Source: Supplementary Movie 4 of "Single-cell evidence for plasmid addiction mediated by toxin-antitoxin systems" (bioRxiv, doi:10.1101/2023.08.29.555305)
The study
The authors remove a mini-F plasmid from living E. coli by cutting it with the I-SceI meganuclease, made when arabinose is present, and follow single cells by time-lapse microscopy. The plasmid can carry a toxin-antitoxin system such as ccd (toxin CcdB, which poisons DNA gyrase; antitoxin CcdA).

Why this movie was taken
It belongs to the part on cells that also carry a resident prophage. E. coli MG1655 lysogenic for phage lambda, carrying the I-SceI plasmid and the ccd-encoding mini-F (label "lambda ccdAB"), grow on an agarose pad of MOPS medium with 0.4% arabinose and chloramphenicol, so that plasmid curing is induced. Single panel: phase contrast in grey, with SopB-mNeongreen in green; this protein binds the mini-F centromere, so green foci mark the plasmid. Images every 15 min; printed clock 00:00:00 to 16:00:00 (hours first). A scale bar is drawn, but its length is not given.

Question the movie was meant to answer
What happens to lambda-lysogenic cells and their descendants when curing of a ccd-encoding plasmid is induced?

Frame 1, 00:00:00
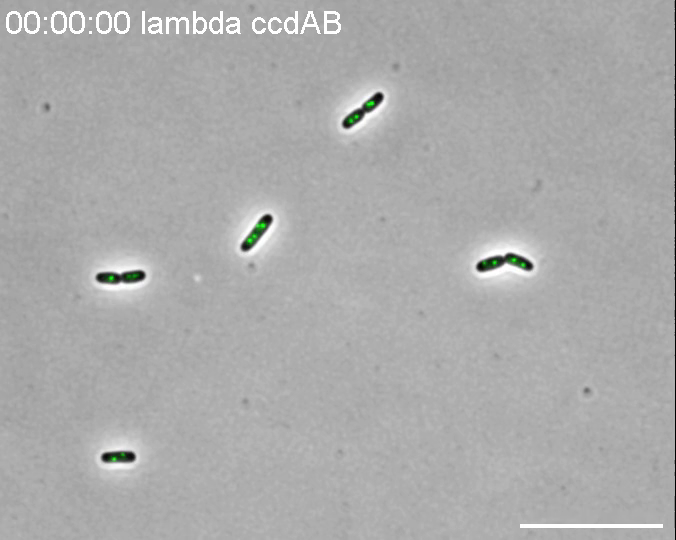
These E. coli are lysogens: each cell should carry a silent lambda prophage, held off by the CI repressor, alongside a mini-F plasmid encoding ccd. Mini-F is kept at one or two copies per chromosome, and the Sop system passes it to both daughters, SopB loading onto the centromere while SopA moves the copies apart. While the plasmid is present, CcdA is made continuously and neutralises CcdB. CcdA is known to be degraded quickly by the Lon protease, so plasmid loss could free the stable toxin. Poisoned gyrase leaves broken DNA, and in other work such damage activates RecA, which triggers the SOS response and CI self-cleavage. Arabinose-induced I-SceI will now cut the plasmid, testing whether curing merely stops division or also wakes the prophage and lyses the cell.

For now the cells look healthy and still carry the plasmid. They are short, phase-dark, intact rods, and three pairs are constricting or have just separated, so the division cycle is running. SopB marks about two foci in most cells and up to four in the longest undivided one, inside the cell body away from the poles, as expected for replicated, partitioned copies. Neither curing nor filamentation is visible yet.

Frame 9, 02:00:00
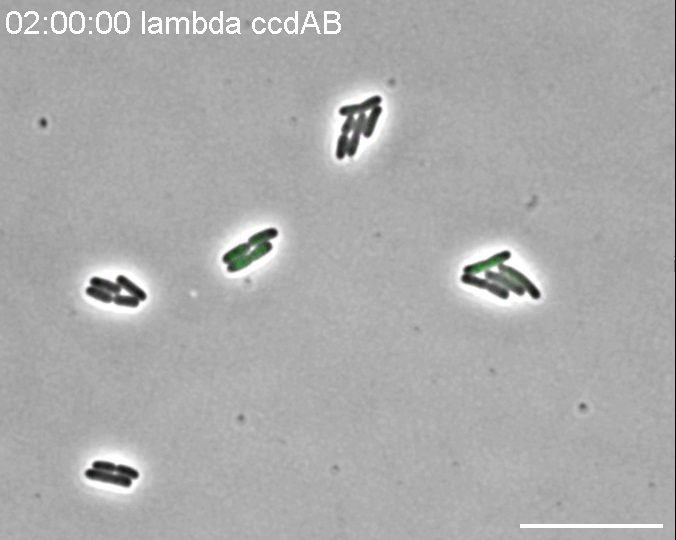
The lysogens are losing mini-F while still growing normally. SopB foci disappear asynchronously: the lowest founder's are fading by 15 minutes and gone by 30, the leftmost pair's by about 45 minutes, while the upper lineage keeps foci to about 01:15 and the middle and right-hand ones to about 01:30. By two hours no clear focus remains. SopB is instead dim or spread through the cytoplasm, as expected if I-SceI cut the plasmid and RecBCD, which degrades linear DNA in E. coli, then destroyed the centromere it was bound to. Cells of the middle microcolony and some on its right-hand neighbour keep the strongest diffuse signal. They probably lost the plasmid most recently, so their leftover SopB has been diluted less by growth, although uneven SopB production could also contribute.

Every founder lineage has divided, giving small groups of intact, phase-dark rods. No cell has lysed or become a clear filament, so plasmid loss does not stop division at once. Inherited CcdA is probably still restraining CcdB; whether prophage induction has begun cannot be seen here.

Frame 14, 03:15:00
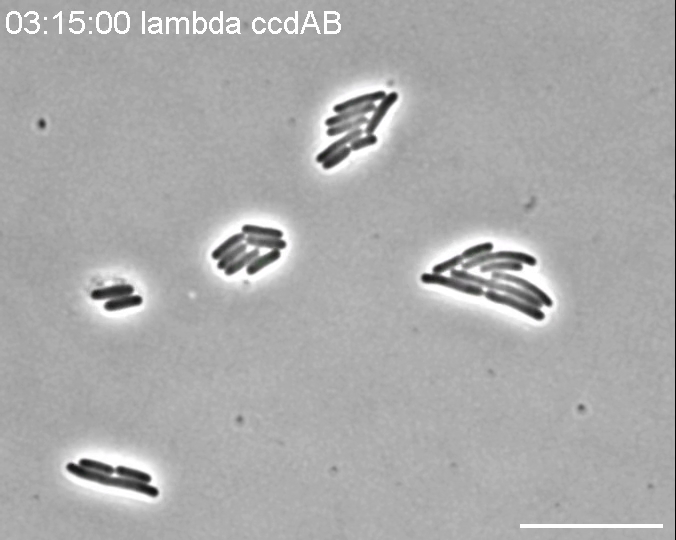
The first lysogens are now bursting. In the leftmost microcolony four intact rods, still lengthening, are present until 02:45. One is gone by 03:00 and another by 03:15, leaving two beside granular debris. Each loss falls within one 15-minute interval without prior shrinkage, which suits lambda lysis: the holin opens the inner membrane, endolysin cuts the peptidoglycan and spanins disrupt the outer membrane. Prophage induction through CcdB, DNA breaks and RecA is probable, though phage is not seen. Gyrase poisoning alone more typically gives filaments, and sisters dying in successive intervals argue against rare spontaneous induction.

Other lineages are at different stages. The lowest microcolony keeps three cells, one nearly doubling in length without dividing, and many cells on the right are lengthening too, consistent with the SOS inhibitor SulA blocking FtsZ. The middle microcolony, which kept SopB longest, still divides into short rods. Time since plasmid loss may contribute, but it does not fix the order: the lowest lineage lost its foci first and is still intact. Diffuse SopB has now almost vanished.

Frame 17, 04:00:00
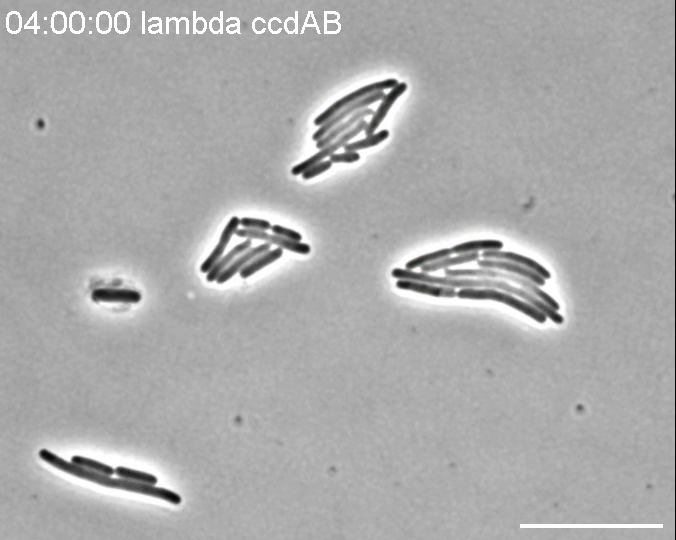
The lysogens keep adding mass while division is shutting down in most lineages, as expected if SOS is spreading: SulA blocks FtsZ assembly without stopping wall elongation. The long cell of the lowest microcolony grows by about half in 45 minutes without separating, and most cells in the upper and right-hand groups lengthen side by side. The arrest is incomplete: one rod in the middle microcolony divides by 03:30 and one in the upper group by 03:45. Most of the middle group's other cells now also elongate, so this late-curing lineage may be following the others.

In the leftmost microcolony another rod lyses between 03:30 and 03:45, leaving a single dark survivor beside pale remnants, so sister cells do not all lyse together. Differences in leftover CcdA, DNA damage or CI could set each cell's delay. The two short cells beside the lowest filament grow far less than it does, for unknown reasons. At the edge of the right-hand group, one rod's cytoplasm becomes uneven from 03:30, with a pale end beside a dark band, while its outline stays whole. It has probably been damaged without bursting.

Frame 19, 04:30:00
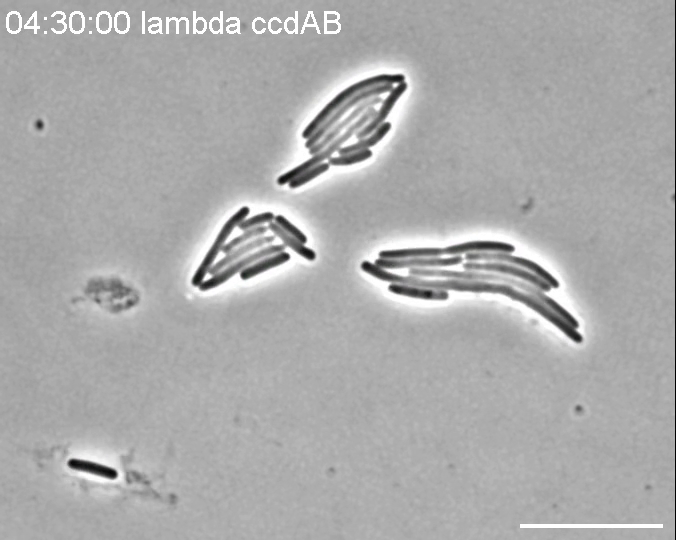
The dying has spread beyond the first microcolony, and lysis now overtakes cells of any length. The last rod of the leftmost lineage bursts by 04:15, ending that lineage. In the lowest microcolony one short cell lyses by 04:15 and the long filament by 04:30, leaving debris around one short rod that is still intact. The filament lengthened steadily to 04:00 but hardly at all in the next 15 minutes, then vanished within one interval. Arrested division therefore did not protect it, and the slow-growing short cell did not need to filament first. This fits a lambda holin clock started separately in each cell by CI cleavage, rather than rupture from overgrowth, though induction is still inferred.

In the right-hand group a long edge cell vanishes by 04:30, leaving faint debris: probably its first lysis. Its remaining cells, and most in the upper and middle groups, keep elongating. The edge rod with the pale end stays intact, its cytoplasm now dark and patchy, but it no longer lengthens.

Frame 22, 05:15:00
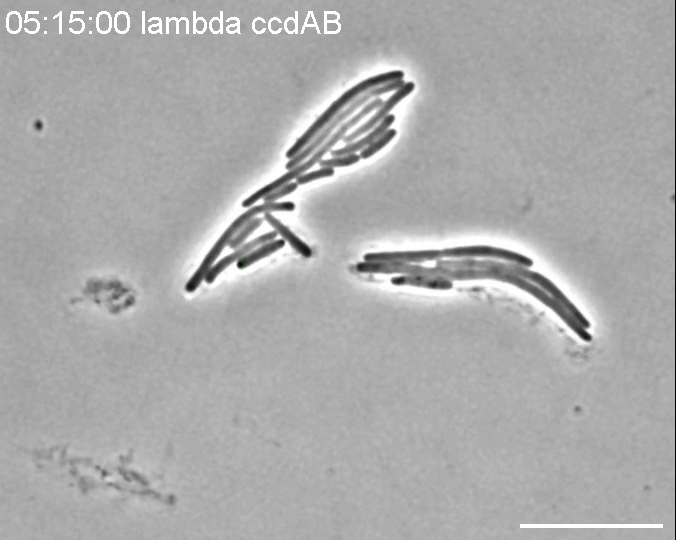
Lysis now reaches the middle and probably the upper lineage, and removes whole filaments from the right-hand group. The last short rod of the lowest microcolony bursts by 04:45, ending that lineage. The right-hand filaments keep elongating until 05:00; by 05:15 at least one, probably two, are gone, with debris along their former length and at the group's ends. Two cells of the middle group, one rod on its right flank and one long curved cell, vanish in the same interval. Growth followed by abrupt loss again fits lambda's holin-timed lysis, though induction remains inferred.

The upper group's outer edge steps inward by 05:15 and a few specks of debris lie along its old position, so one outer-flank filament has probably lysed. Two of its cells divide while neighbours elongate, so any SOS block is uneven. Curing at quite different times is thus followed by losses in the middle, upper and right-hand groups within one interval, so time since curing cannot alone set the order.

One intact middle-group rod shows a small polar SopB focus from 04:45: perhaps uncut plasmid, perhaps aggregated SopB. A granular rod beneath the right-hand group barely grows, so it may be failing without lysing.

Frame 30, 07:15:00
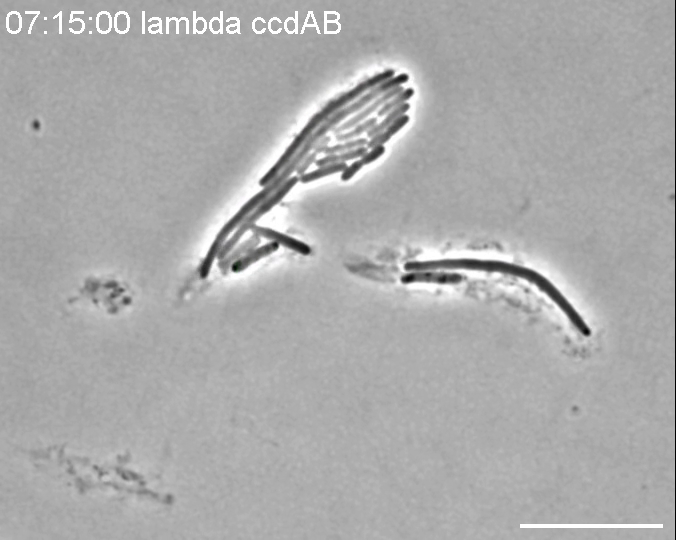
The lysogens are now sorting into cells that lyse, cells that stall and cells that still divide. In the right-hand group, one filament is lost by 05:30 and others by 06:00. The last filament stays intact but does not measurably lengthen from 06:00 to 07:15, while the upper lineage keeps expanding, so the halt belongs to this cell and not to the whole field. The granular rod beside it does not grow either. Gyrase poisoning may be limiting transcription and replication in both; whether the filament's halt is a pause or a failure cannot yet be told.

In the middle group, two long outer cells burst between 06:00 and 06:15, leaving pale remnants. An inner rod then fades to a pale ghost between about 06:30 and 07:15, more slowly than the abrupt losses elsewhere. The rod with the polar SopB focus neither grows nor lyses, and its single focus stays put, which favours aggregated SopB over replicating plasmid without proving it.

The upper lineage loses another outer-flank filament by 06:00, this time leaving abundant debris. Its other cells still lengthen, and several divide into short rods without visible SopB foci, so plasmid retention is not evident. Lower CcdB activity or well-repaired DNA could be sparing them.

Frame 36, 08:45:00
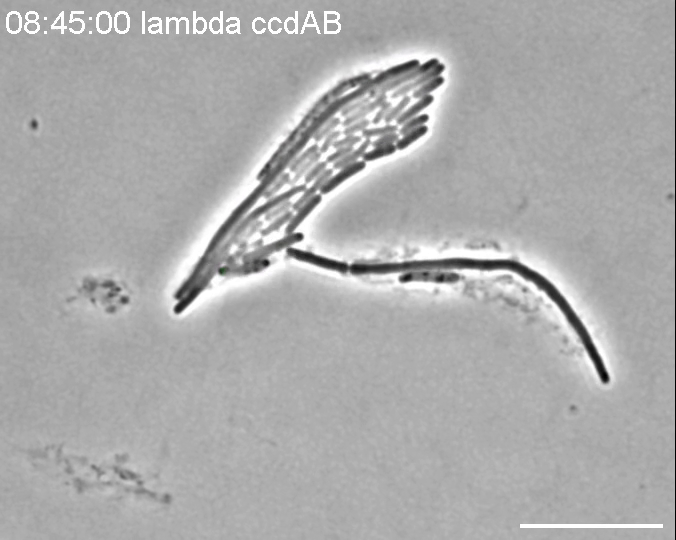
Some lysogens are recovering from the arrest rather than dying in it. The last right-hand filament, whose growth had halted, resumes elongation: it lengthens by about four fifths in 90 minutes, then divides between 08:30 and 08:45, releasing a much shorter daughter from one end. Division near a pole is typical of E. coli filaments leaving SOS, where Lon degrades SulA and FtsZ rings can form again. This cell probably repaired its DNA before its prophage committed to lysis.

The upper lineage proliferates fastest, its short rods dividing repeatedly without visible SopB foci, as expected if cured cells have diluted their remaining CcdB through growth.

Death continues alongside. A long cell on the upper group's outer flank turns granular from about 08:00, and the stalled middle rod turns pale and granular by 08:30. Its SopB focus persists at the same pole, further favouring aggregate over working plasmid. Both leave visible bodies, so lambda lysis is less certain here than toxin-driven failure. The granular rod beneath the filament still does not grow.

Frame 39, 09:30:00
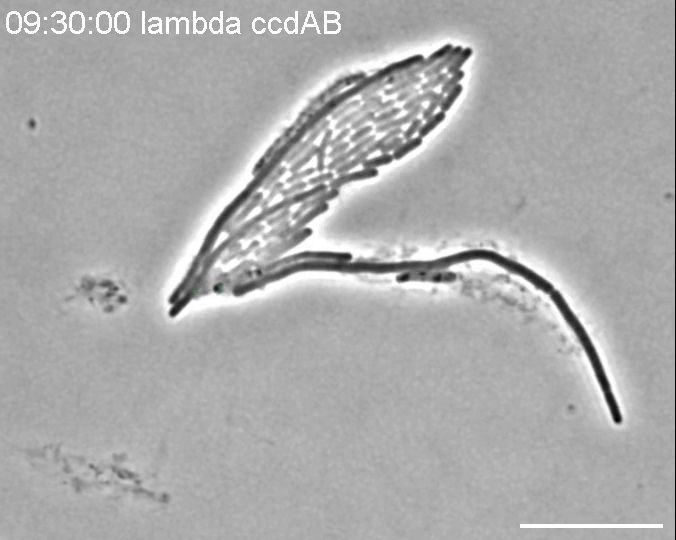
The surviving lysogens are now in outgrowth, and no new lysis is clear in this interval. The recovering filament adds about half to its length in 45 minutes, a doubling time of roughly 75 minutes. It and its released daughter slide past each other by 09:00, as expected when separated cells elongate against neighbours, and the daughter grows too. By 09:30 the filament has a narrow notch far from its first division site, near its bend, probably a second septum. Repeated division would fit SulA falling and FtsZ rings returning; continued growth without lysis suggests that CI has kept, or regained, control of the prophage, if the prophage is still there.

The upper lineage keeps producing short rods with no visible SopB foci, so cured cells can proliferate. A few long cells persist among them, so recovery is uneven even between close relatives.

The failed cells do not recover: the outer-flank cell stays granular, the middle rod fades further around its polar focus, and the granular rod beneath the filament still does not grow.

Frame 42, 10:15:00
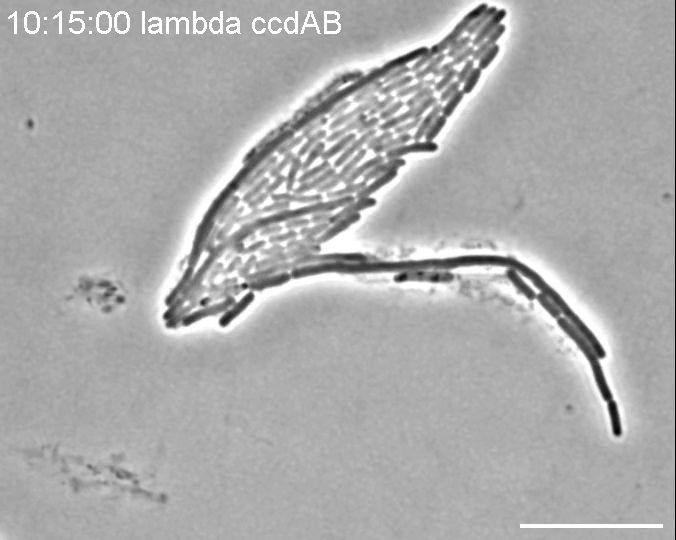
The recovering filament is now being cut into many viable cells. The notch near its bend was a true septum: by 09:45 the cell has separated there, and the two pieces grow past each other. A short cell is also marked off at the far tip by 09:45, and by 10:15 several short rods lie along the bend. Short rods likewise appear where the filament's other end and its earlier daughter meet the upper lineage, while a long middle stretch remains undivided. Division has thus resumed at several sites within 45 minutes, probably because falling SulA lets FtsZ rings form between already segregated chromosomes, so mass built up during the arrest is quickly turned into progeny.

The upper lineage keeps multiplying, and one of its inner long cells probably divides by 10:15. The long filament on its outer flank, continuous at 10:00 beneath the granular dead cell, shows a break about midway by 10:15, so it too is beginning to divide. No new lysis is evident, consistent with prophage repression holding in these survivors. The granular cells remain inert, and the SopB focus stays with its faded rod.

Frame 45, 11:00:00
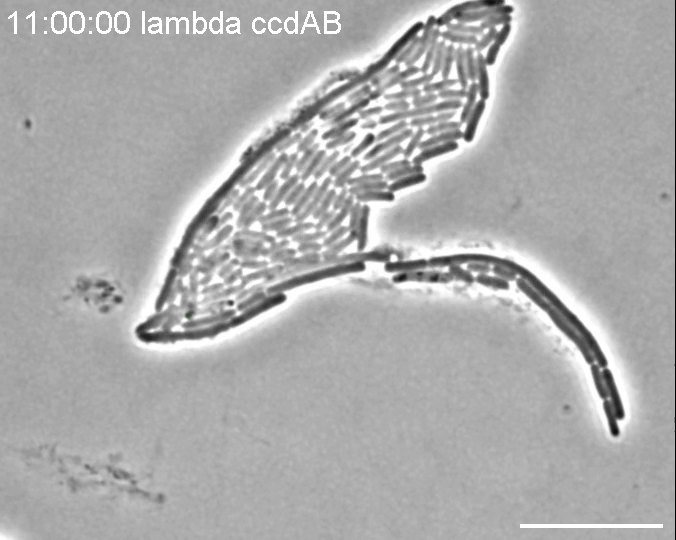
The survivors' recovery is now exponential outgrowth, with division nearly catching up with growth. The long middle stretch of the recovering filament forms a septum by 10:30, and its halves have pulled apart by 11:00. More rods separate along the bend and at the far tip, some pushing up against the inert granular rod. In the upper lineage, the conspicuous inner long cell is replaced by short rods by 10:30, probably through several divisions. The outer-flank filament is slower but not blocked: its midway break is plain by 10:30 and persists, and a constriction appears near its lower end, yet each half is still many cell lengths long.

Upper-lineage growth builds pressure in the packed monolayer: cells near the tip turn sideways between 10:30 and 10:45, and a blurred patch by 11:00 suggests some are being forced into a second layer. No lysis is clear, so any phage released earlier is not visibly killing these cells, as expected if their prophage's CI still confers immunity.

The SopB focus rides outward with its faded rod without multiplying, so the proliferating cells remain apparently plasmid-free.

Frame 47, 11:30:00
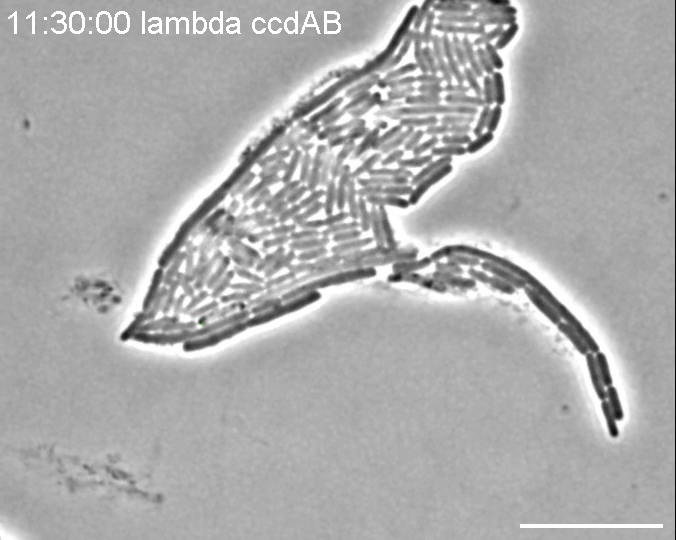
The surviving lysogens keep growing and dividing, including the slowest-recovering cell. The constriction near the lower end of the upper group's outer-flank filament now looks like a completed division, and the midway break widens as its halves move apart. Both halves are still long, so cell division here still lags behind growth. At that group's lower edge, a long cell separates near the tip and slides outward past its neighbour by 11:30. A rod near the arm's far end also appears to divide.

Crowding now shapes the colony. Interior cells swing into new orientations, and small dark bodies with bright gaps appear between them by 11:30. These are probably cells tipped on end or pushed into a second layer. A few late lysis events cannot be excluded, but no mass lysis follows, so the prophage, if retained, probably remains repressed in most survivors.

The granular rod is only tilted by its growing neighbours. The lone SopB focus shifts slightly without multiplying, giving no sign that plasmid replication has resumed.

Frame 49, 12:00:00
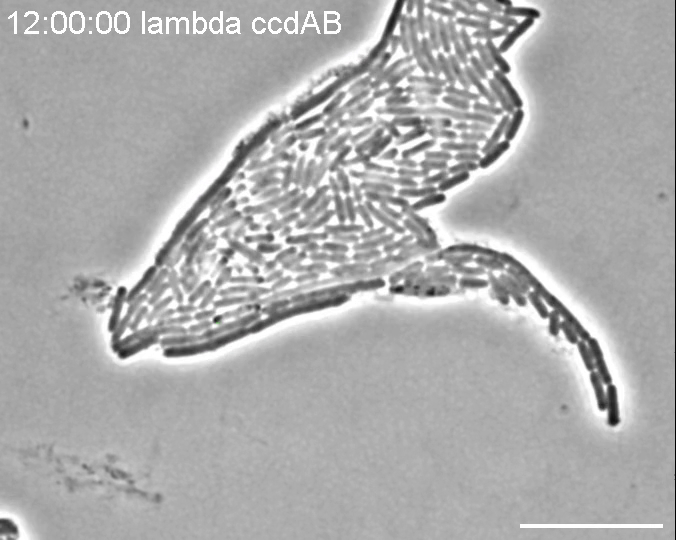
The surviving lysogens keep growing and dividing with no sign of renewed lysis, and mechanical pressure from growth increasingly sets their arrangement. An edge rod beside the notch splits into two by 11:45. At the lower tip, a cell pivots outward and by 12:00 lies against old lysis debris. The former filament's progeny no longer lengthen their arm: from 11:45 short rods buckle out sideways, as expected when growing files are linked only end to end after septation.

The bright gaps and dark bodies inside the colony largely give way to ordinary flat rods by 12:00, favouring tipped or displaced cells over late lysis, though some dark, overlapping rods remain.

Recovery is still uneven: the long cell at the lower edge, or an unseparated chain, extends by about a third, and the outer-flank filament, though now plainly parted midway, remains in long pieces. The granular rod stays inert, and the lone SopB focus does not multiply. A neighbouring colony begins entering the field, so survival is probably not unique to these lineages.

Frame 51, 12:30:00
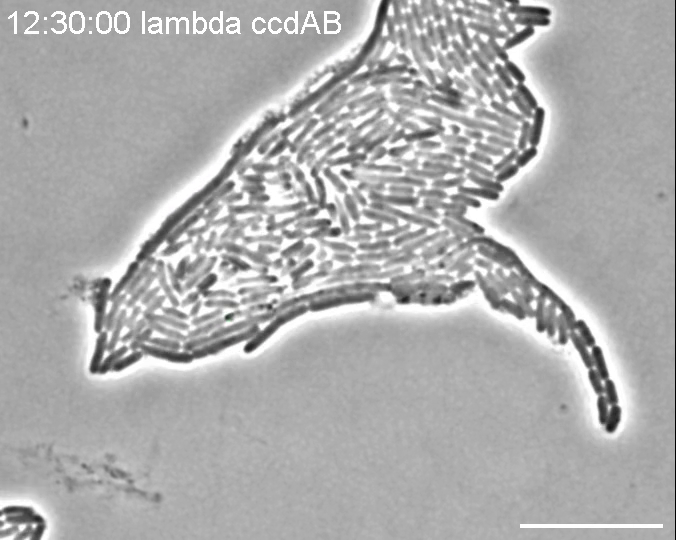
The surviving lysogens keep turning stored length into progeny, and the slow long cell at the colony's lower edge is now among them. By 12:15 it has separated partway along. By 12:30 the pieces have slid apart, one swinging its free end outward, with another likely division site nearer the granular rod. It therefore seems to have been a late-dividing filament or unseparated chain rather than a permanently blocked cell. The two main pieces of the outer-flank filament stay long without a clear new break, so recovery remains uneven.

Growth in the upper lineage pushes its rods into the notch, narrowing the gap to the former filament's arm. There, short rods turn crosswise into a side-by-side row, relieving pressure along the file. A few dark, overlapping interior cells suggest local displacement out of the monolayer.

No lysis is clear. The granular rod stays inert, and the lone SopB focus persists with fluctuating brightness but has not multiplied, again favouring residual aggregate. The neighbouring colony, now several packed rods, is also growing.

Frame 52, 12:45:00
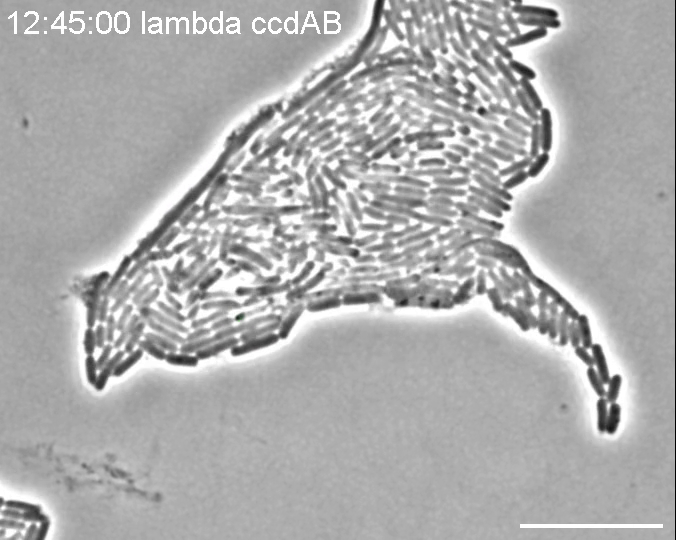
The surviving lysogens are completing another round of division, and the late-dividing cell at the colony's lower edge has now become a row of separate rods. The piece that had swung its free end outward is cut into shorter cells, which fold back against the colony edge. Probably FtsZ is now working at several sites along what was a filament or unseparated chain. At the far end of the former filament's arm, rods splay apart at their junctions as growth pushes on the file. The outer-flank filament remains parted midway, but its pieces stay long, so its recovery still lags.

Inside the colony, a few small round dark bodies are probably rods tipped on end by crowding. Bright gaps widen near the lower edge, so isolated lysis there cannot be excluded, though no mass lysis follows.

The granular rod stays inert. The lone SopB focus remains clear and still has not multiplied.

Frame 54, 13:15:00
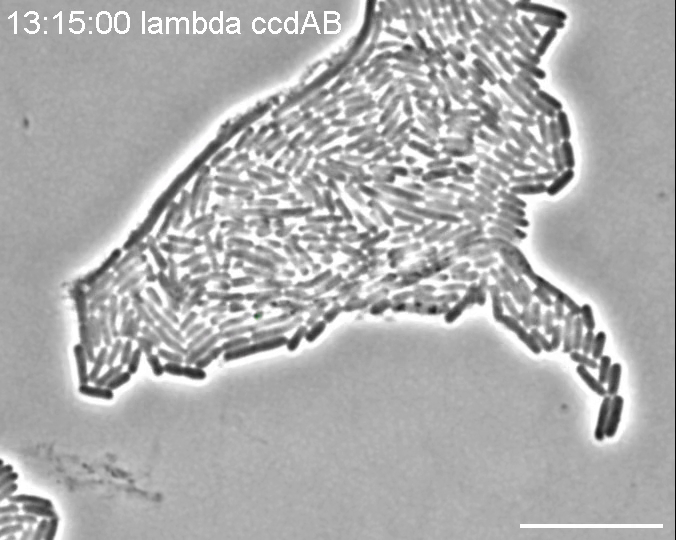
The surviving lysogens keep growing and dividing, and cured cells now refill spaces that had looked like possible lysis sites. The bright gaps near the lower edge close with intact rods by 13:15, so crowding and shifting cells explain them better than phage release. Along that edge, a short rod swings outward by 13:00 and lies beside another by 13:15. Its longer neighbour extends by roughly a quarter, while the next edge rod shows a constriction, so division remains unsynchronised.

The two halves of the outer-flank filament now meet end to end again, with remains of the granular dead cell lying across the junction, so growth has pushed them together rather than undone their division. The lower end releases a short rod, which moves away from it. Most division sites in the halves are probably still restrained, or their chromosomes poorly segregated.

Above the inert granular rod, dark overlapping cells suggest that pressure is pushing some into a second layer. The lone SopB focus still does not multiply, while the neighbouring colony adds rods.

